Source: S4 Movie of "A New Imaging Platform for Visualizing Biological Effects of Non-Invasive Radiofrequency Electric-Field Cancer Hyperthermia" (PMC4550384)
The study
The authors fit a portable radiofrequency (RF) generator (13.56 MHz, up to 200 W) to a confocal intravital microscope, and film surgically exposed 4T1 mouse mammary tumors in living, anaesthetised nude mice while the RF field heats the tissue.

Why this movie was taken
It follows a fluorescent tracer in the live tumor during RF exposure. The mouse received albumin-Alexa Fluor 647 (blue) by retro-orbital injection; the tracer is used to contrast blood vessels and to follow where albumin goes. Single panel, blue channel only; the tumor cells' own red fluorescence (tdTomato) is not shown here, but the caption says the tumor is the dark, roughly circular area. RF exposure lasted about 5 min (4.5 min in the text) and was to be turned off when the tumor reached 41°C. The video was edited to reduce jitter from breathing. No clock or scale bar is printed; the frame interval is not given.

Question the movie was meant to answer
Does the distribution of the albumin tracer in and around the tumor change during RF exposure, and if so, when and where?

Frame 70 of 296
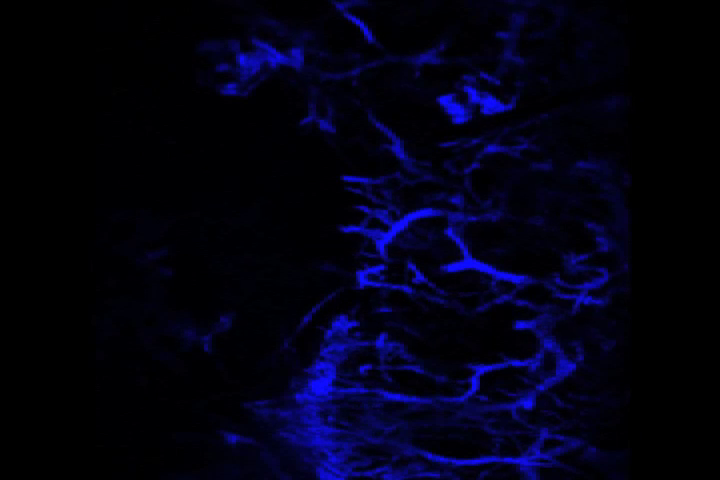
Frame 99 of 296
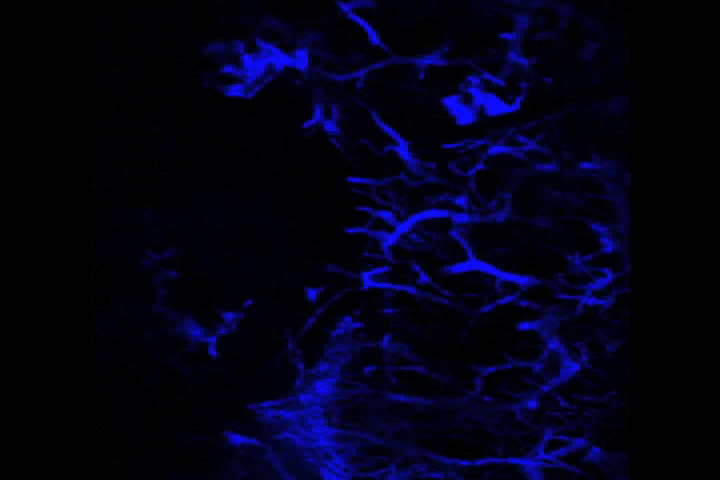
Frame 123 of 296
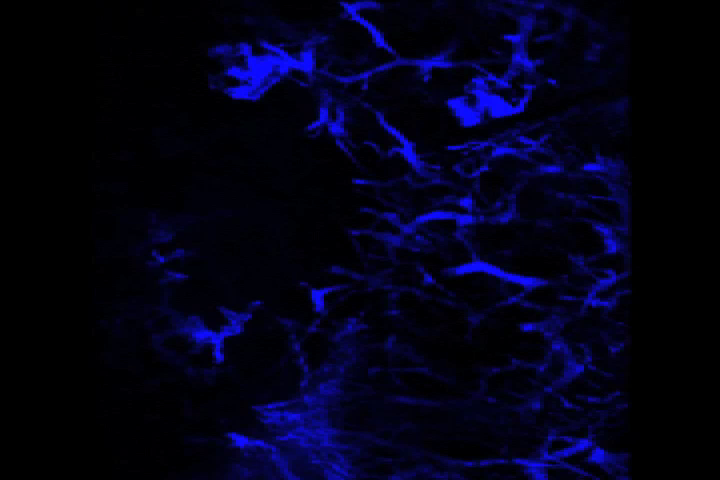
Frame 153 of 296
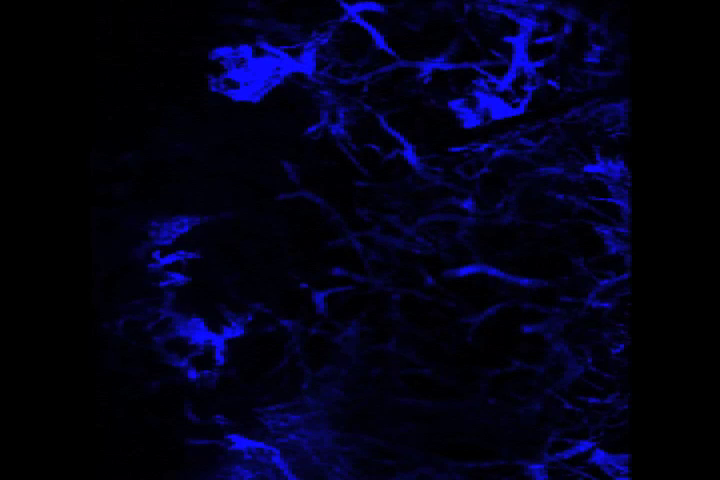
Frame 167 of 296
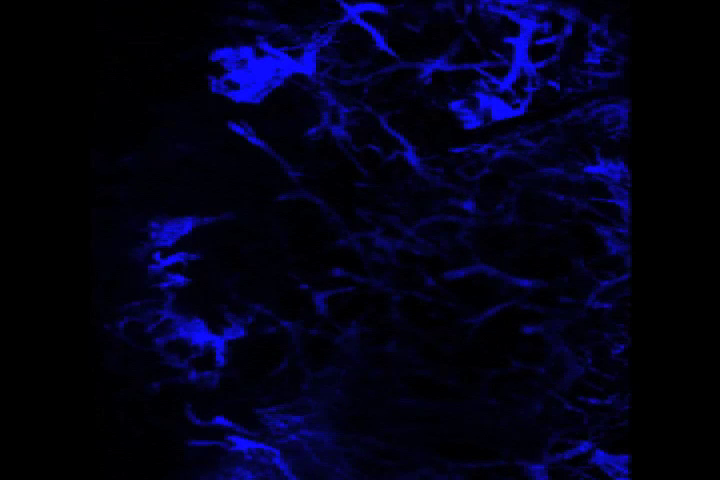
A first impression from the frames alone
The tissue excursion is asymmetric: slow departure, long plateau, then an accelerating return with sideways slide. Seen in frames: network vessels fade over roughly 70 to 153, the rearranged state lasts to about 256, and early vessels return mostly between 270 and 287 while the tissue slides toward the bright clusters. The change is still speeding up near the end. The early drift was smaller and mainly away from the tumor, so the return does not retrace the outward path. Established knowledge: passive cooling after heating stops should be steepest first and then slow down. Inference: an accelerating, non-retracing return fits simple cooling poorly. Active refocusing, a postural or muscle-tone change under anaesthesia, or a delayed mechanical release are worth testing.

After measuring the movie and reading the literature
Heated tumor slides back faster than it left
In one film of one mouse tumor heated with radio waves, the microscope view changed slowly to a different tissue layer over about 150 frames, then went part of the way back in about 40 frames while sliding sideways, most likely because tissue or focus moved; what started the return cannot be told from the film.

What started the return cannot be tested here: the film carries no RF-off mark, temperature, stage, focus or breathing record, and the asymmetry is seen in one recording of one mouse, with no repeat in three independent movies opened.

Within that recording the asymmetry is real. From frame 1 to about 151 the starting vascular network gives way to another pattern, correlation with frame 1 falling to 0.14, while the field drifts about 23 pixels away from the tumor. A rearranged state lasts to about frame 240, though a vessel is still filling in. The field then slides upward, from 0.27 pixels per frame at 241-253 to 1.27 at 277-289.

The first reader needs two corrections. Speed levels off after about frame 277. And the return fails to retrace only in the image plane: once shifts are removed, returning vessels match outward frames in reverse order. I repeated this on the tumor cells' own red texture in S3, with brightness normalised, and found the same reverse order. The red match ends at its null level (0.76 against 0.75), so the final frames do not show a full return to the starting layer. A suggestion of tilt did not survive its null and is dropped.

The cycle is mostly motion. All four quadrants slide alike, and red protein inside tumor cells, which cannot perfuse, roughly doubles and then falls. The imaged layer must be changing. That weakens this movie as evidence for albumin entering the tumor; the paper's tissue sections are separate and untested here.

By eye, figure stills place the return near 4.5 minutes, the stated end of RF, and the figure stops there. Cooling as a simple follow-the-temperature process fits poorly: the probe cools steeply first, and exponential relaxation is the worst of three fits. Breathing frames were edited out, and seven large steps carry 17.4 of 44.6 pixels of the return. A weaker speed-up survives without them, but cuts made before both exports cannot be excluded.

The same group later wrote that heat expansion and breathing moved the focal plane and that operators refocused live. This paper also reports RF interference with the stage, said to be fixed. Retraction after heating and operator or stage movement are about equally likely. S1 and S2 show focus loss and drift but not this cycle. What is left as new is only the time course in this one film.

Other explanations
1. Operator refocus or stage move (0.4). For: the same group documents real-time refocusing when the image dims; RF interfered with the motorized stage, said to be solved with foil; the slide is rigid. Against: it is gradual over about 45 frames, and the image ends dimmer than frame 1 (13.96 against 14.79), an odd result of refocusing.
2. Removed frames create the acceleration (0.15 as sole cause). For: respiratory jitter was edited out; large steps cluster in the return and carry 17.4 of 44.6 px. Against: S3 and S4 advance together almost linearly, and a speed-up remains without those steps. Cuts shared by both exports would be invisible.
3. Real tracer redistribution or vessel opening and closing (0.05 for the whole cycle). For: the plateau vessel filling. Against: the red texture retraces too and the whole field slides.
4. Posture, muscle tone, anaesthesia or mechanical slip (0.2). It fits a rigid slide; untestable here.
5. Display scaling, bleaching or saturation (<0.03). Saturated pixels <1%; none moves structures. For: abrupt red steps at S3 140-141 and 255-256 could be cuts, breaths or rescaling.

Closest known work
NEAREST: PMC4927593 (opened, passages), same group, RF microscope type and 4T1 tumors. Same: breathing and RF thermal expansion moved the focal plane, tissue moved and warped, operators refocused live, out-of-focus frames were skipped. Left as new: only the time course in this one movie, a slow departure and a fast, partly retracing return with a sideways slide.
PMC8534089 (opened, keyword passages): hyperthermia with intravital microscopy; heating may expand tissue and change pressure and flow; no such excursion there.
PMC5347121 (opened, keyword passages): RF timing in 4T1; no motion result found.
PMC3543396 (not opened, abstract opening only): filters movement artifacts in intravital imaging; not heating.

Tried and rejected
"Still accelerating to the end": speed levels off after about frame 277. Exponential relaxation: worst of 3 fits. Acceleration from a few steps alone: remains without them, but weaker. Differential cutting between S3 and S4: mapping near-linear. Local shrinkage around the tumor: 4 of 4 quadrants move alike. Tilt, suggested by quadrant depth matching: dropped, because the top-left match is below its null. S1 focal loss near 386 s lies near an apparent zero-power marker in Fig 5I, but power was stepped often and other dips occur, so not counted. S2: lateral drift from about 1150 s near the last high-power step, no return after RF off, late tracking unreliable.

